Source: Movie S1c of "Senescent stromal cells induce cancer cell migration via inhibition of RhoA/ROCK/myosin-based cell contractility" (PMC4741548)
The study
The authors make human fibroblasts (mainly WI-38 lung fibroblasts) senescent with bleomycin, collect the serum-free medium conditioned by them (Sen CM), put it on cultured human breast cancer cells, and test how the secreted factors affect cell shape, the cytoskeleton, traction forces and movement.

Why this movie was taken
It is a close-up, single-cell example from the basic description of the response to Sen CM. It shows one T47D cell (human epithelial breast cancer line) in Sen CM. The image is label-free phase contrast, in greyscale, with no fluorescent marker; brightness reflects optical thickness and halo, not a particular protein. Single panel, 140 by 140 pixels. Time-lapse imaging in the paper used a 10x phase objective with one frame every 15 min; the printed clock (h:min) runs from 00:00 to 21:45. There is no scale bar in the frames. Exactly when Sen CM was added relative to the clock is not certain.

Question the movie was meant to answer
Do the shape, size and position of a single T47D cell change over time in Sen CM, and if so, when and how are any such changes related in time?

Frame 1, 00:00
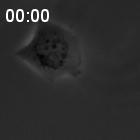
This T47D cell, a luminal breast carcinoma cell, is spread and anchored, holding its shape through a balance of forces. In adherent epithelial cells generally, Rac- and Arp2/3-driven actin polymerisation pushes thin lamellae outward, integrin adhesions grip the substrate, and Rho/ROCK-driven myosin II pulls inward on them. T47D cells normally keep E-cadherin contacts and move little, but no neighbour touches this one here, so its outline probably reflects its own adhesion and tension. Senescent fibroblasts are known to secrete cytokines, chemokines, growth factors and proteases; the experiment asks whether this mixture shifts that balance enough to change the cell's shape, spread area or position.

At clock zero the cell is polygonal and asymmetric. It tapers to a pointed corner on one side, with an inward-curving edge beside it, as expected where cortex under tension spans between adhesions. Opposite, a broad, low-contrast, organelle-poor margin looks like a thin lamella. Dense granules, probably lipid droplets, lysosomes or other vesicles, crowd the thicker centre around the likely nucleus. The weak halo fits a flattened cell rather than a rounded, mitotic or detaching one. A single frame cannot show whether the lamella is advancing, and because the timing of Sen CM addition is uncertain, this may not be an untreated baseline.

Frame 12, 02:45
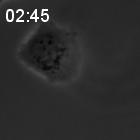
The cell stays anchored and remodels its edge without moving away. Thin cytoplasm fills the notch in the lower margin by about 00:30. That edge then fluctuates, and by 02:45 it is a smooth, rounded lamella, probably through local actin-driven protrusion alternating with retraction. On the opposite side the inward-curving edge gradually straightens and the pointed corner blunts late, between 02:15 and 02:45. Advance of cortex between the adhesions or lower tension along that edge could explain this. The broad lamella opposite barely advances, so this is not directed migration, and spread area changes little.

Inside, three dark bodies keep their spacing while turning together by roughly 40 degrees. I would now call them nucleoli rather than vesicles, which means the nucleus is probably rotating, as microtubule motors and actin flow can do in other cells. Granules beside it reshuffle. Nothing here can yet be attributed to Sen CM, because a spread cell could fluctuate this way without it.

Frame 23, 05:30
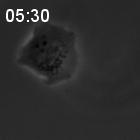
The cell stays anchored at a similar spread area while its edge becomes more scalloped, probably because cortical tension is pulling the margin inward between a few firm adhesions. The smooth, rounded lamella of 02:45 gradually turns angular, with corners at its upper and lower ends and a slight retraction between them. At one spot on the lower margin a small dark knob, perhaps a ruffle or bleb, projects at 03:45, flattens at 04:00, returns as a pointed spike at 04:15 and settles into a persistent corner by 04:30, so the same site probably protrudes repeatedly before it holds. From about 05:00 the adjoining edge bows inward with a stronger halo, suggesting a thicker, steeper border. Contractile actomyosin arcs could do this, but so could local loss of protrusion.

The presumed nucleoli keep their arrangement until about 04:30, then tilt by roughly 20 degrees, so nuclear rotation appears episodic. They also shift slightly away from the lamella, while granules form a crescent on the lamella-facing side. There is still no net migration, and this remodelling cannot yet be assigned to Sen CM.

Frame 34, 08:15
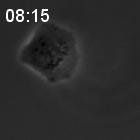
The cell keeps its footing and roughly its spread area, and most of the activity is inside it. The granules gather from a loose crescent into a tighter band by about 07:00, then loosen somewhat while the whole group shifts a little away from the lower margin, mostly after 07:30. The outer edge there barely advances, so the organelle-poor zone between widens only slightly. Vesicles are probably being carried inward, by dynein on microtubules or by retrograde actin flow, rather than new membrane spreading.

The presumed nucleoli turn together by another 10–15 degrees, mostly between 06:00 and 06:30 with a little more by 07:30, then hold nearly still, again fitting episodic nuclear rotation.

The corner opposite the lamella narrows to a small tip around 06:30, broadens, then blunts and withdraws slightly between 07:45 and 08:15. A weakened adhesion yielding to cortical tension could explain this. The lamella's upper corner also rounds off. With no matching advance in front, this is still local remodelling, not migration, and no response to Sen CM can be singled out.

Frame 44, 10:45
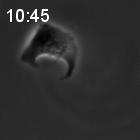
The cell abruptly loses its hold along the lower margin and contracts, the first large change in shape and spread area. Until about 09:30 it remains well spread; the blunted corner opposite the lamella sharpens again, suggesting renewed tension or anchorage there. Inside, change comes earlier: after about 08:30 the presumed nucleoli reverse their turn, going back by 10–15 degrees before 10:00 and roughly 25 by 10:30, and from 09:00 they shift away from the lower margin. The forces on the nucleus were probably altering before the edge failed.

The lower margin begins to indent near its corner at 10:00 and gains a bright local border at 10:15. By 10:45 that region has collapsed into a deep, smooth arc between two retained points, one drawn into a narrow horn. Cortical tension on a freed edge between surviving adhesions would give this shape. Adhesion failure or a surge of contraction could start it, but the second need not apply: in companion example movies, a Rho-activated cell in Sen CM (CN03) stays spread, while a Rho-inhibited cell without Sen CM (CT04) is tailed and motile.

The remaining body darkens with a stronger halo, so cytoplasm has probably piled up. The upper and lamellar edges stay nearly in place, so this is one-sided retraction, not yet migration. Early mitotic rounding remains possible, and a Sen CM effect is plausible but unproven.

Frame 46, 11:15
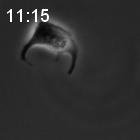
The cell keeps contracting away from its lower margin, and the pull now stretches the points where it still holds on. The arc rises further into the body in both 15-min steps, most on the side opposite the lamella. There the broad corner that remained at 10:45 thins into a curved tail, while the other horn slims and its tip withdraws only slightly. Both tails probably end on surviving integrin adhesions, with myosin II tension emptying cytoplasm from them into the body. Loss of adhesion between the tails would give the same shape.

The upper margin barely moves, so this is still one-sided shrinkage of the spread area, though the cell's centre shifts away from the freed edge. Granules gather into a compact cluster near the lamellar side, probably swept in as the cytoplasm is compressed. By 11:15 a small faint nub projects from the arc, perhaps a new protrusion or a retraction remnant. The tails fit incomplete detachment or early mitotic rounding, but the body is not yet round and no chromosomes are resolved.

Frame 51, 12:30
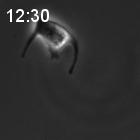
The cell now holds a contracted state, with slower shrinkage, tails under tension and a small new protrusion. The body draws up and narrows mainly between 11:15 and 11:45, then changes little, as if inward pull is approaching balance with the remaining anchorage. The tail opposite the lamella loses its faint, bent end by 11:30, then straightens and thins while its main tip stays nearly fixed. The other tip also holds, which supports adhesion at both ends with tension between. Myosin II may supply that tension, but nothing here reports it, and a companion Sen CM cell given the myosin inhibitor blebbistatin still carries long tails.

On the lamellar side, the thick body withdraws from its old edge, leaving a thin rim continuous with the tail; the stronger halo between them fits a steeper, thicker body.

The faint nub grows by 11:30 into a small, spiky fan that persists and changes outline, favouring actin-driven protrusion over a retraction remnant. Mitotic rounding now looks less likely, because the body stays elongated. The cell is probing locally, not yet migrating, and a Sen CM effect remains possible but unproven.

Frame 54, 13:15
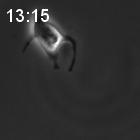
The cell has begun to trade old anchorage for new, pushing out a leading process from the freed edge while its two tails give way. The spiky fan broadens by 12:45, narrows by 13:00, then lengthens quickly by 13:15 into a stalk with a small flared foot. Because it reaches beyond its own earlier limit, active extension fits better than a retraction remnant. It still lies well inside the ground the cell covered before the collapse, so the cell may be reoccupying lost substrate as much as setting out. Actin polymerisation probably drives it, perhaps with microtubule support, and the flared end may be probing for new integrin adhesions.

The tail opposite the lamella thins and shortens, its tip drawing back, so that adhesion is probably weakening. The lamellar-side tail keeps its tip nearly fixed, but the body pulls away from its base and leaves it hooked, with its old rim narrowing. Meanwhile the thick body tapers and leans toward the new process, as if traction is being redirected along it. This is early polarisation with only a small body shift, not established migration, and its link to Sen CM remains unproven.

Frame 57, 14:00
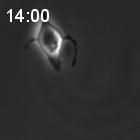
The cell now pulls its body toward the new process, the first sign that retraction on one side is matched by advance on the other. The process lengthens slightly by 13:30, bends toward the lamellar-side tail as its longest, thinnest form at 13:45, then shortens by 14:00 into a broader wedge. Extension, partial withdrawal and thickening suggest that the thin tip held poorly, while cytoplasm and probably actin filled its base into a sturdier front.

The body's lower end advances a short way behind it, and the flank above the opposite tail draws inward, leaving a diamond-shaped body. Myosin II contraction working against adhesions under the wedge could produce this shift.

Both tails continue to yield. The opposite one shortens, fades and bends, as if slackening; the lamellar-side tip, nearly fixed until now, slips back while its hook persists. Their adhesions are probably sliding or releasing. The displacement is still small, so sustained migration and a Sen CM cause remain unproven.

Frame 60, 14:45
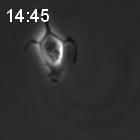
The cell now translocates its body: the front takes hold first, the body follows, and the rear trails last. At 14:15 the wedge splays into several short lobes, probably actin-driven protrusions testing for adhesion, then spreads and fades by 14:30 as if flattening, and reaches further by 14:45 with a dark, thick tip. That tip has only now regained the lower margin held before the collapse, so the ground crossed so far is ground the cell had vacated. The body advances at every step, by nearly a third of its length overall, which fits contraction pulling it toward adhesions beneath the front.

The upper margin, anchored for hours, finally yields: it tapers behind the body and by 14:45 is drawn into a thin tether. The tether suggests that adhesion persists there while cytoplasm is hauled forward; the clock hides its far end.

The lamellar-side tail shortens only slightly. The opposite tail darkens and keeps its reach, so my reading that it was steadily giving way was too strong. Front and rear are now coupled as in migration, but persistence and a Sen CM cause remain unproven.

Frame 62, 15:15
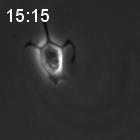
The cell keeps hauling its body forward, but its front now barely gains ground, so traction and rear release dominate over new protrusion. The body advances in both 15-min steps, by about another quarter of its length, and closes on the front. By 15:00 the front spreads into lobes, one reaching toward the lamellar side; by 15:15 it is a short, concave edge between two points. Tension between small adhesions could shape that edge, with myosin II drawing the body toward them.

Behind, the tether stays straight and roughly doubles in visible length, as expected if its hidden far end is still anchored and cytoplasm is drawn out as the body leaves. The lamellar-side tail's elbow stays nearly put while its base moves forward, sharpening the bend, so the elbow is probably adherent too. The opposite tail loses its bent outer segment by 15:00 and thickens at its end, fitting release and recoil there. Directed movement now persists for more than an hour, but one cell cannot assign it to Sen CM.

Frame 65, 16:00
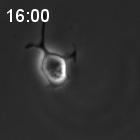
The cell keeps moving, mainly by drawing in its rear, while its front only creeps forward. The body advances in every 15-min step, by roughly a third of its length overall, and its rear gains more than its front, so it becomes shorter and rounder. The front loses its two points and becomes a low, thin rim that gains a little ground by 15:45 and then stalls. Contraction has probably pulled the body almost onto its front adhesions, with little new protrusion beyond them.

The bases of the tether and opposite tail converge by 15:45, then lift off the body by 16:00 as a Y on a shared stem. Their outer arms still hold, so tension along them probably sets the angles at the junction. The lamellar-side elbow slides along its outer segment, leaving a short T-shaped end; its adhesion was therefore weaker than I suggested.

The body now occupies the front half of the ground it covered before the collapse, and its leading rim has just passed the old lower margin. Displacement is clear, but much of it has been a return across old territory, front extension lags, and a Sen CM cause remains untested here.

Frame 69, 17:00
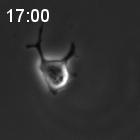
The cell creeps on in the same direction but is slowing, probably because its rear attachments now resist the pull. The body advances by about a fifth to a quarter of its length, mostly by 16:15, while its rear edge flattens into a taut line between two tails. A contractile actin band there, balanced by surviving adhesions, would fit this shape.

The stem of the Y roughly doubles in length and its junction shifts toward the opposite tail's tip, which holds, so tension along the arms is probably being redistributed. The lamellar-side tail first collapses to a stub, then by 16:45 becomes a thick, curved arm that reaches back along the faint outer strand and lengthens by 17:00. Cytoplasm refilling a retained strand, or renewed protrusion, could explain this, so this tail is not simply releasing.

In front, the thin rim becomes spots at 16:15, then one small, persistent point from 16:30, perhaps a new adhesion site, but with little further extension.

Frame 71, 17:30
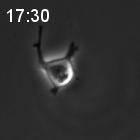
The cell has stopped advancing along its earlier path, and its body is now pulled sideways toward the lamellar-side arm. The body moves that way in both steps, by roughly a sixth of its length in all, and by 17:30 its lower end backs slightly off the front point. The rear edge tilts, rising at the arm and dropping at the tether, which suggests that tension between the anchors has become uneven.

The lamellar-side arm broadens at its base, straightens and forks at its tip by 17:30. Renewed actin-driven protrusion with fresh adhesion probably makes it a competing front. The opposite arm of the Y holds until 17:15, then shortens by about half, as if its adhesion failed and it recoiled. The tether's tip now shows below the clock, so it may be starting to withdraw.

The front point darkens and thickens without extending, and the flank to the tether pulls straight, consistent with a loaded anchor. One sideways shift does not yet establish a turn.

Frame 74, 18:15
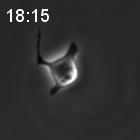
The cell keeps shifting sideways, and its former front is becoming one of the anchors it pulls away from. The body moves toward the lamellar side in small, steady steps, by roughly a fifth of its width overall, so the turn suspected at 17:30 now looks persistent. The lamellar-side arm merges its fork into a blunt, thick club by 17:45, but its tip hardly extends. Myosin II tension against this adhesion, with unequal resistance elsewhere, therefore explains the shift better than new protrusion does.

The shortened arm of the Y shrinks to a nub that slides toward the body and disappears by 18:00, fitting completed recoil. The tether thins and its tip withdraws slightly, while its base becomes a dark triangular node joined to the body by a drawn-out neck. The sharp bend there implies a local adhesion holding against the pull. The old front point stretches into a tapered process with its tip nearly fixed, and the flank between it and the node bows inward, as expected under tension.

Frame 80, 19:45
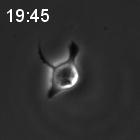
The cell is rounding up while slung between three attachments, and its sideways shift has nearly stopped. The body changes from a lozenge to a thicker, near-circular mass, mostly by 19:00. After 18:45 it gains no more ground sideways; over the whole interval it instead moves by about a sixth of its width along its earlier forward line, without yet giving back the sideways gain. The front process creeps outward slightly and broadens at its base, so I was too quick to call it only a trailing anchor.

Thin dark cords now border the rounded body and meet at a sharp junction, the flank to the front process straightening by 18:45. Cortical actomyosin bundles under tension, set in thin cytoplasm, probably form them. The tether's tip withdraws in steps, and its triangular node dissolves into a smooth curve by about 19:15, so adhesion there is probably releasing.

The lamellar-side arm narrows at its base while its tip holds as a paddle. A small spur at 18:45 does not last. The rounding could reflect stronger contraction, weaker adhesion or preparation for mitosis; the retained processes do not decide between them.

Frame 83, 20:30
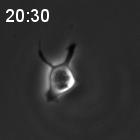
The cell resumes a slow advance along its earlier path, with its front process spreading and the body following. The front's pointed foot broadens by 20:00, puts out a faint fleck or spike beside it at 20:15, and by 20:30 is a wider, fainter foot reaching slightly further. Actin-driven spreading into a thin lamella with new adhesions probably underlies this. The body shifts by roughly a fifth of its width toward the front process, mostly after 20:00.

Behind, the cord between the two rear arms shortens by about a fifth, mainly because the lamellar-side arm's base moves toward the tether. This fits a contracting actomyosin bundle, or body movement dragging the base along. That arm's paddle narrows into a strap as its tip slips only slightly, suggesting that cytoplasm drains from it while adhesion persists. The tether holds its reach but thins at its end.

The body loses its circular outline and gains a blunt corner on its free side, so mitotic rounding looks less likely.

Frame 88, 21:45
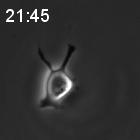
The cell keeps advancing in small steps, with its front adhesions spreading while the rear arms are stretched. The front foot puts out a small spike at 20:45, fades at 21:00, then splays into two lobes by 21:30 and ends as a wider fan with a concave edge. Actin-driven protrusion, with tension between new adhesions, probably shapes it. The body follows by roughly a fifth of its length, keeps its slightly elongated form and does not divide, further weakening mitotic rounding.

Behind, the lamellar-side arm thins and lengthens while its flared tip nearly holds, as expected if an adhesion persists and the body draws cytoplasm away. The tether straightens and loses its faint outer end, probably by partial release. The cord between their bases shortens again.

Over the whole movie, one-sided contraction from about 10:00 reduced spread area first, protrusion followed, and clear displacement began near 14:00. Until about 15:00 the cell was re-covering ground it had vacated; its body now lies largely beyond the old lower margin, while both rear arms still end inside the old footprint. This order fits loss of anchorage permitting motility, but without an untreated cell it cannot show that Sen CM caused it.

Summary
This T47D cell balances substrate adhesion, actomyosin tension and edge protrusion; I infer these forces from shape, as nothing is labelled. For about 9.5 h it stays spread and anchored, remodelling its edges without net movement while its nucleus probably rotates. From 10:00 to 10:45 the lower margin collapses into an arc between surviving attachments, through adhesion failure, a changed contraction balance or both. By about 11:45 the cell is a small, thick body held by tails. A nub on the freed edge, faint at 11:15, becomes a fan, then by 13:15 a leading process. From about 14:00 the body follows it, moving fastest until about 16:15, while former edges are drawn into tethers. The front first re-covers ground the cell had vacated, regains the old lower margin near 14:45 and passes it by 16:00. After 17:15 the body is pulled sideways until about 18:45 and partly rounds, then creeps forward until 21:45. Tails releasing at different times probably steer these changes. The cell neither divides nor fully detaches.

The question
Yes: shape, size and position all change, in sequence. The cell is broad and polygonal at 00:00; at 10:45 it has lost its lower margin, so spread area falls before the cell travels. At 14:45 a compact body with thin processes is moving behind a new front. By 21:45 the body has moved about one and a half of its own lengths from its 14:00 position, but only about one from the centre of the original spread cell, because the collapse had first carried it the other way. Contraction thus preceded protrusion, and protrusion preceded displacement. There is no scale bar for absolute size or speed.

This cell alone cannot show that Sen CM caused the changes or how long after addition they began. The companion low-magnification movies help: several cells in Sen CM collapse into similar tailed arcs, and at least one spreads again, while no cell in the FM control field does so in the frames sampled. These are single fields, so they support an association rather than a rate.

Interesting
1. The front grows from the edge that had just collapsed. In *Dictyostelium*, a repellent can start migration by retracting what becomes the rear (PMC5863766); here the retracted side becomes the front. A companion Sen CM cell also sends a fan into its arc and then spreads again, so this front may begin as re-spreading that turns into migration because the rear fails to hold. The sequence is clear, the mechanism a guess. Rac and RhoA biosensors, or laser release of one edge, could test it.

2. The collapse takes under an hour after hours of stability, suggesting a threshold in the contraction–adhesion balance. I am confident it is abrupt, not that it is a switch. Stronger contraction is not the obvious cause: in the companion single-cell movies a Rho-inhibited cell without Sen CM is tailed and motile, a Rho-activated cell in Sen CM stays spread, and a blebbistatin-treated Sen CM cell keeps long tails. Long tails with a mobile body also fit low Rho activity, since macrophages lacking RhoA and RhoB retract their tails poorly yet move their bodies faster (PMC4848558). Each drug movie shows one example cell. Traction microscopy with labelled paxillin would show whether force falls, rises or follows adhesion loss.

3. Dark bodies, probably nucleoli, turn together by roughly 70 degrees up to about 08:00, then turn back by about 25 degrees and shift away from the lower margin as the collapse approaches. Rotation itself is not a warning sign: a spread FM cell shows a similar turn of its dark bodies, around 65 degrees, and never collapses. The reversal and shift before the edge indents could be an early sign, but one cell cannot show this. A labelled nucleus, with dynein or LINC-complex disruption, could test it.

